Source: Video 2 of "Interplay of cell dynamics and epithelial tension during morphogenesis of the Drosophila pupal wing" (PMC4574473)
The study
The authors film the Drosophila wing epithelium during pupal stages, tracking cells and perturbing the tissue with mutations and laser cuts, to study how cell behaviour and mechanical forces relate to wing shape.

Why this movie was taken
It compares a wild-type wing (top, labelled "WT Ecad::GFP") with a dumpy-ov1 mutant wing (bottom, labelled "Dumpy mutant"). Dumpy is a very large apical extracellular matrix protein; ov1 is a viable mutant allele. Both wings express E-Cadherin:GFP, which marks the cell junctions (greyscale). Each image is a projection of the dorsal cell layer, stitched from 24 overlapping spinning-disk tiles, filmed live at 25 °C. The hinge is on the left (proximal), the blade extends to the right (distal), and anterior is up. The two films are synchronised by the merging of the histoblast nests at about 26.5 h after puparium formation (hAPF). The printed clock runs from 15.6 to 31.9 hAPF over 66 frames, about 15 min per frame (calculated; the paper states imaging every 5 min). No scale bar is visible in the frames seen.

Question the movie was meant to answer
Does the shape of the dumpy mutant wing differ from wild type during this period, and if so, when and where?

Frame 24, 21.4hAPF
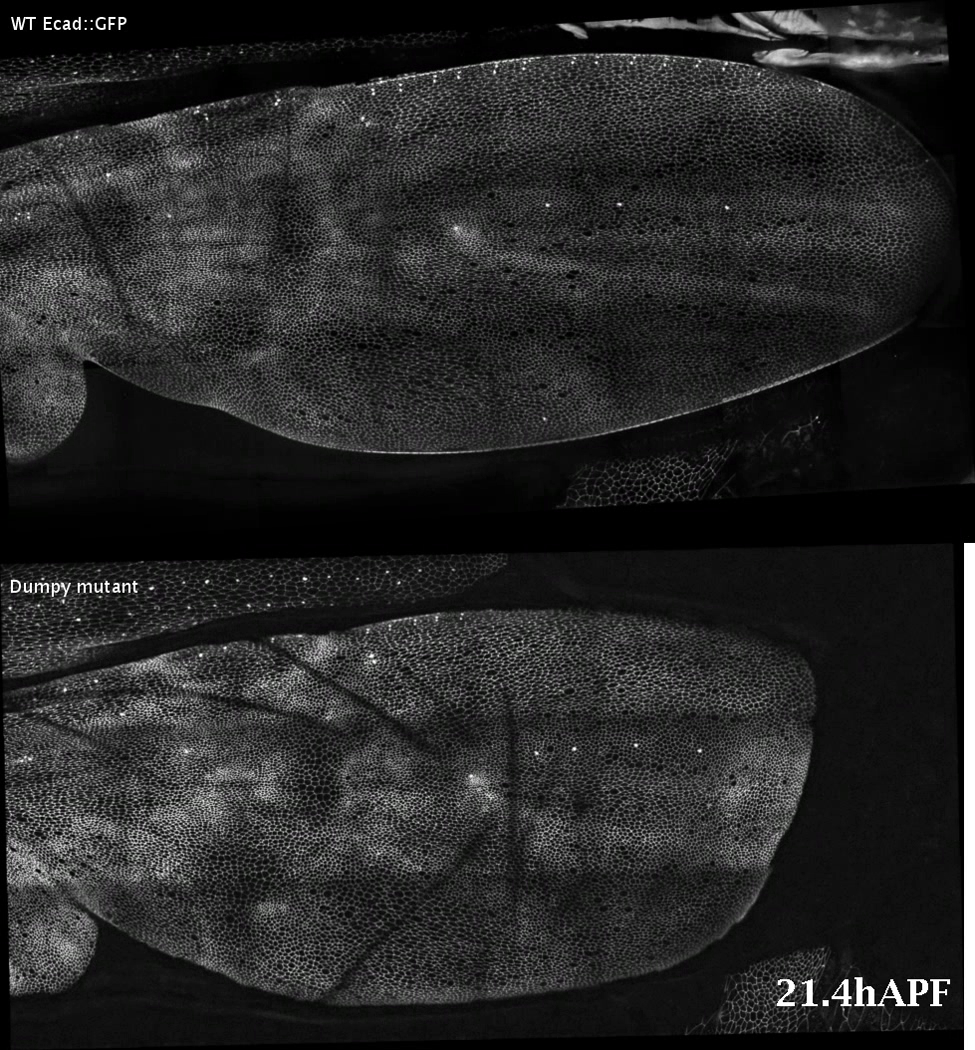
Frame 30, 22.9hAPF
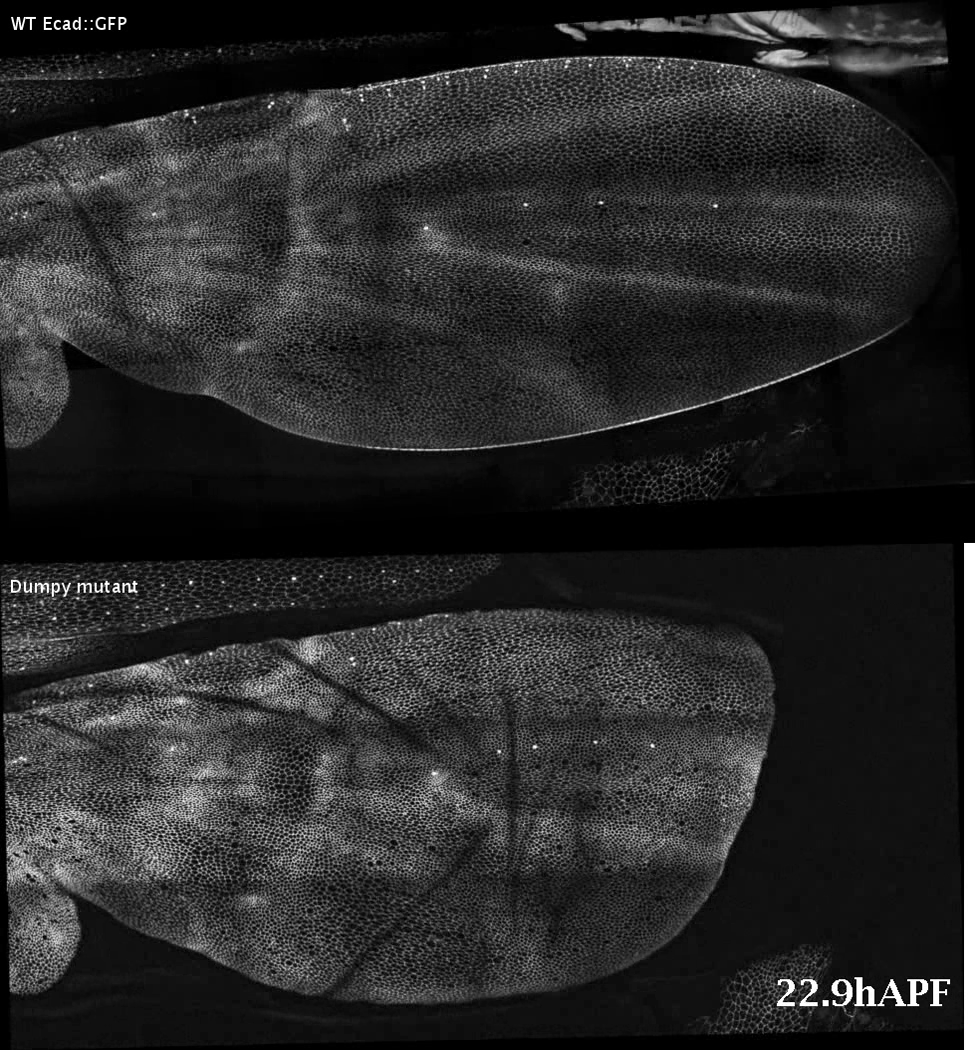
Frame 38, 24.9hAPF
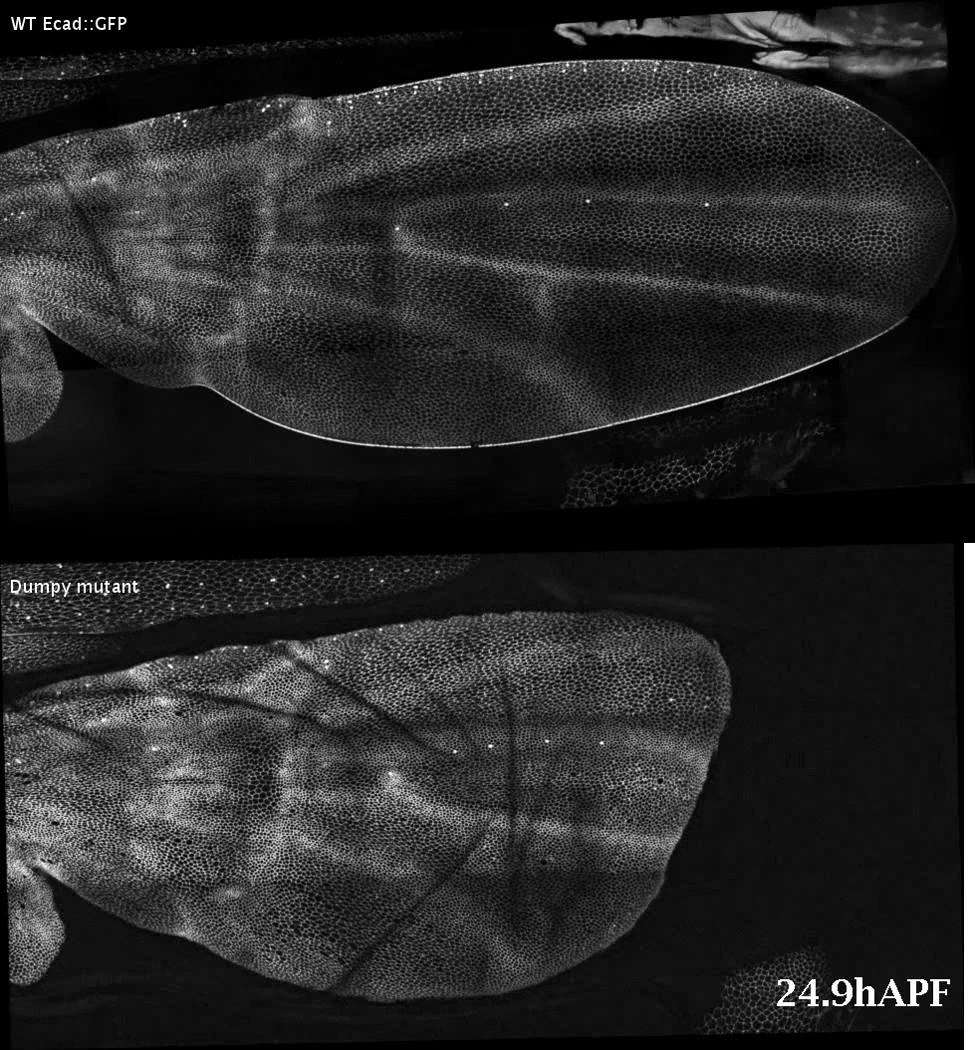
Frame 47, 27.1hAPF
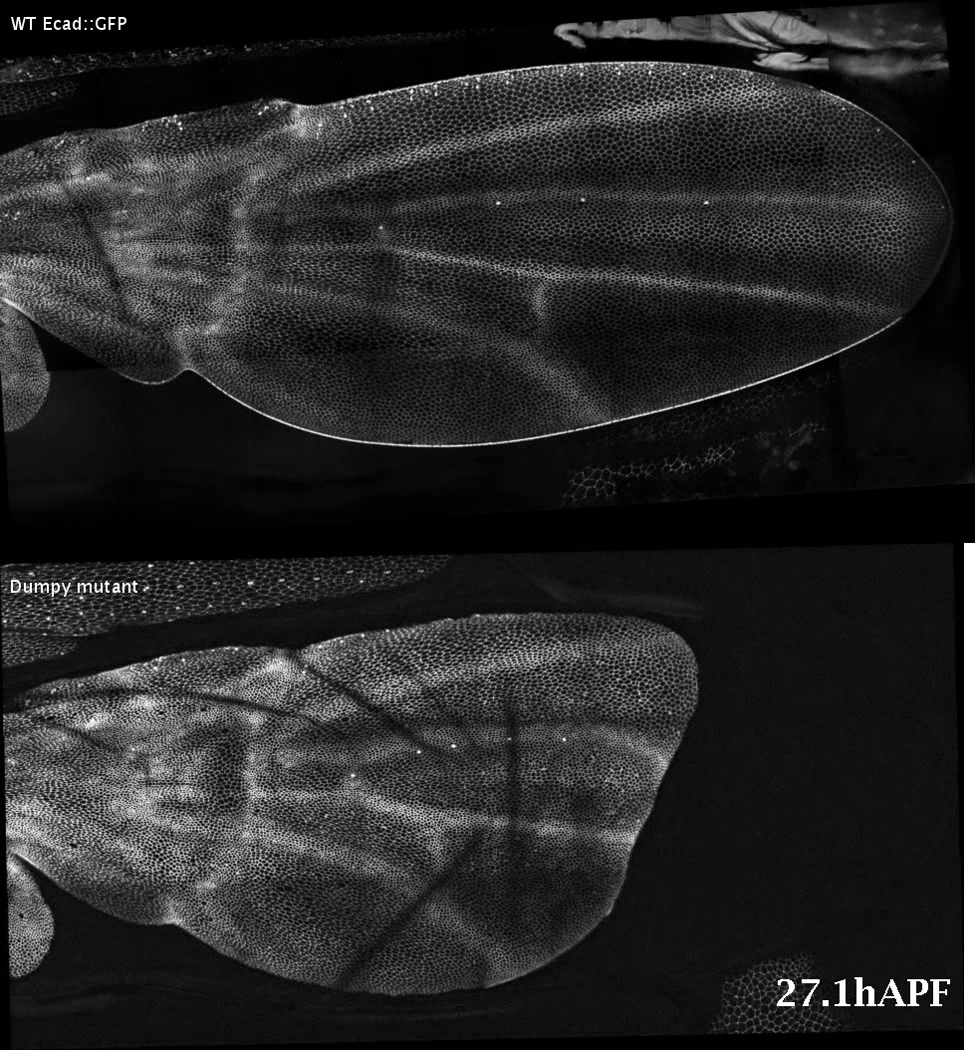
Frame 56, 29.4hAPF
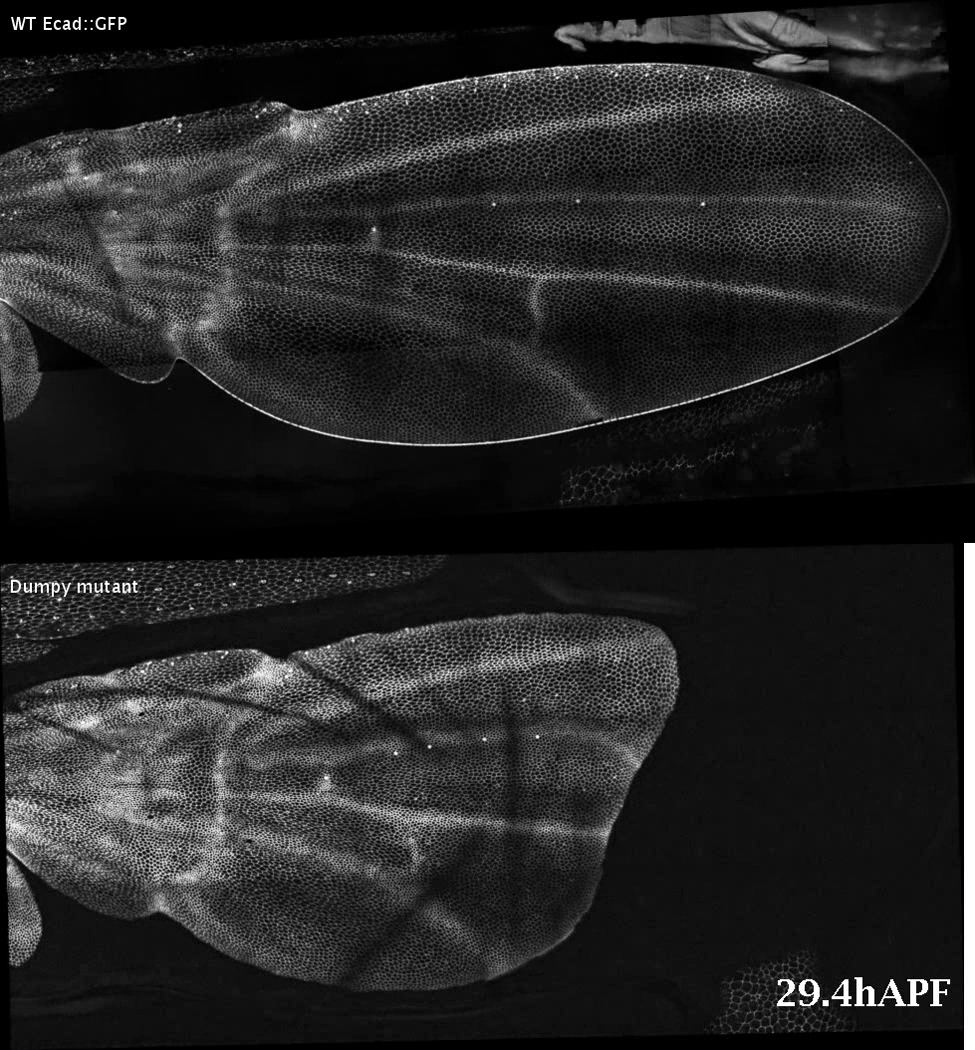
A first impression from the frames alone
A continuous bright E-Cadherin edge outlines the wild-type margin but is absent or weak in the mutant. From about 20 h a thin, continuous bright line follows the wild-type posterior margin and later reaches around the tip. The mutant margin shows no comparable line. The line appears while the wild-type blade is being stretched. It could be a junctional cable reinforced in cells that carry the anchored load, or margin cells seen edge-on because the held sheet curves sharply there. Either reading would make it a possible visible correlate of distal anchorage, which the notes infer only from movement. Optical tilt or different exposure could also produce it.

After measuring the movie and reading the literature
Bright wing-edge line does not track anchorage
A bright cadherin line does appear along the normal wing's edge in this movie and not the mutant's, but the paper's close-ups show such a line in the mutant too and after the edge is cut loose, so it most likely reflects which depth of the curved edge was filmed, although no depth data were available to prove that.

The decisive test, optical sections through the margin in both genotypes, could not be run because no raw stacks are available. What follows separates what is seen from what is inferred.

The pupal wing is a flattened two-layered bag whose edge is a fold between dorsal and ventral sheets. The first reader saw that fold light up in the wild-type wing but not in the dumpy wing and asked whether cells carrying anchored load reinforce their junctions.

The observation holds for this pair of wings. In wild type the posterior edge is no brighter than interior junctions until frame 16 (ratio 0.84), reaches 1.63 at frame 21 and 5.30 at frame 66; in dumpy it is 1.26 at frame 1 and 0.93-1.08 after frame 16. Zooms agree. Similar interior brightness makes exposure an unlikely cause.

The load reading is contradicted by the paper's own pictures. Figure 2-figure supplement 2 shows a bright continuous line in 5 of 5 dumpy close-ups at 22 h, including the distal site reported to lack tension-bearing links, and around 1 of 1 dumpy wing at 37 h, 15 h after its margin was cut free. In wild type the line also survives the first minutes after a cut in Video 1. Conversely, the uncut posterior edge in Video 8 has no continuous line (0.79-0.98). So line and anchorage can come apart.

Some evidence goes the other way. Of four stitched wings examined, only the fully anchored one has a continuous line; the dumpy wing and the two matrix-cut wings lack it. Onset coincides with stretching, the weak early dumpy rim fades as that wing retracts, and Video 8 begins with a partial line that breaks up. Video 5 is the same wild-type wing as Video 2, so there is no second intact wing. A smaller amount of E-Cadherin in dumpy margins is not excluded, because close-ups and stitched films differ in gain.

Viewing depth fits both sets of facts. The stitched films scan about 30 sections of the dorsal layer with semi-manual focus and project the highest-contrast plane. If the scan reaches the fold, its junctions pile into a line; otherwise the edge just ends. In three dumpy close-ups the line is bright while the interior is mostly dark, as expected at margin depth. Releasing a wing may move its fold out of range. This is inference, at about 75%; a real margin rise in both genotypes remains possible.

The passages read do not mention the line, and four searches found no paper on it. A viewer should not read the missing edge in the dumpy film as missing E-Cadherin. Low interest.

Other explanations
A. E-Cadherin cable reinforced by anchored load (about 6%). For: points a-d above. Against: line in 5 of 5 dumpy sites and 1 of 1 cut dumpy wing, persistence after cut in Video 1, no continuous line on the uncut posterior edge of Video 8. A quantitative reduction in dumpy is not excluded. B. Real E-Cadherin rise or cell narrowing at the margin in both genotypes, hidden or revealed by focus (about 16%). For: lines in both genotypes; veins brighten over the same time. Against: no measurement separates it from edge-on stacking. C. Exposure or display scaling (about 3%). Against: interior levels similar.

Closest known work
Nearest opened: PMC4574473 (source): same wings; Fig 2-fs2 shows the line in dumpy without comment. PMC7617321 (opened, passages): Fat-Dachsous versus hinge contraction, dpy-RNAi used to lower PD tension, Sqh and Ft stability on junctions by orientation; no margin line in the passages read. PMC4995041 (opened, passages): raised bond tension and transient F-actin/Myosin II at the dorsoventral boundary of larval discs, the margin's precursor; earlier stage, different readout. Abstract only: PMC10022687 (Myosin II at compartment boundaries), PMC8520396 (docked phenocopies dumpy oblique). Left as new: nothing beyond the caution that the line in Video 2 is not an anchorage readout. Four searches found no paper on a pupal margin E-Cadherin line.

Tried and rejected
Exposure difference: interior levels similar. Video 5 as a replicate: same wing. Videos 6 and 7: view calls failed because they were not opened in this session; not used. Mask of a check was wrong in dim posterior areas of Videos 8 and 9, so a second edge finder was run, itself with stray points in WT and dumpy; same ranking. Video 1 ratios come from images with changing focus and near saturation; they show persistence, not a rise.

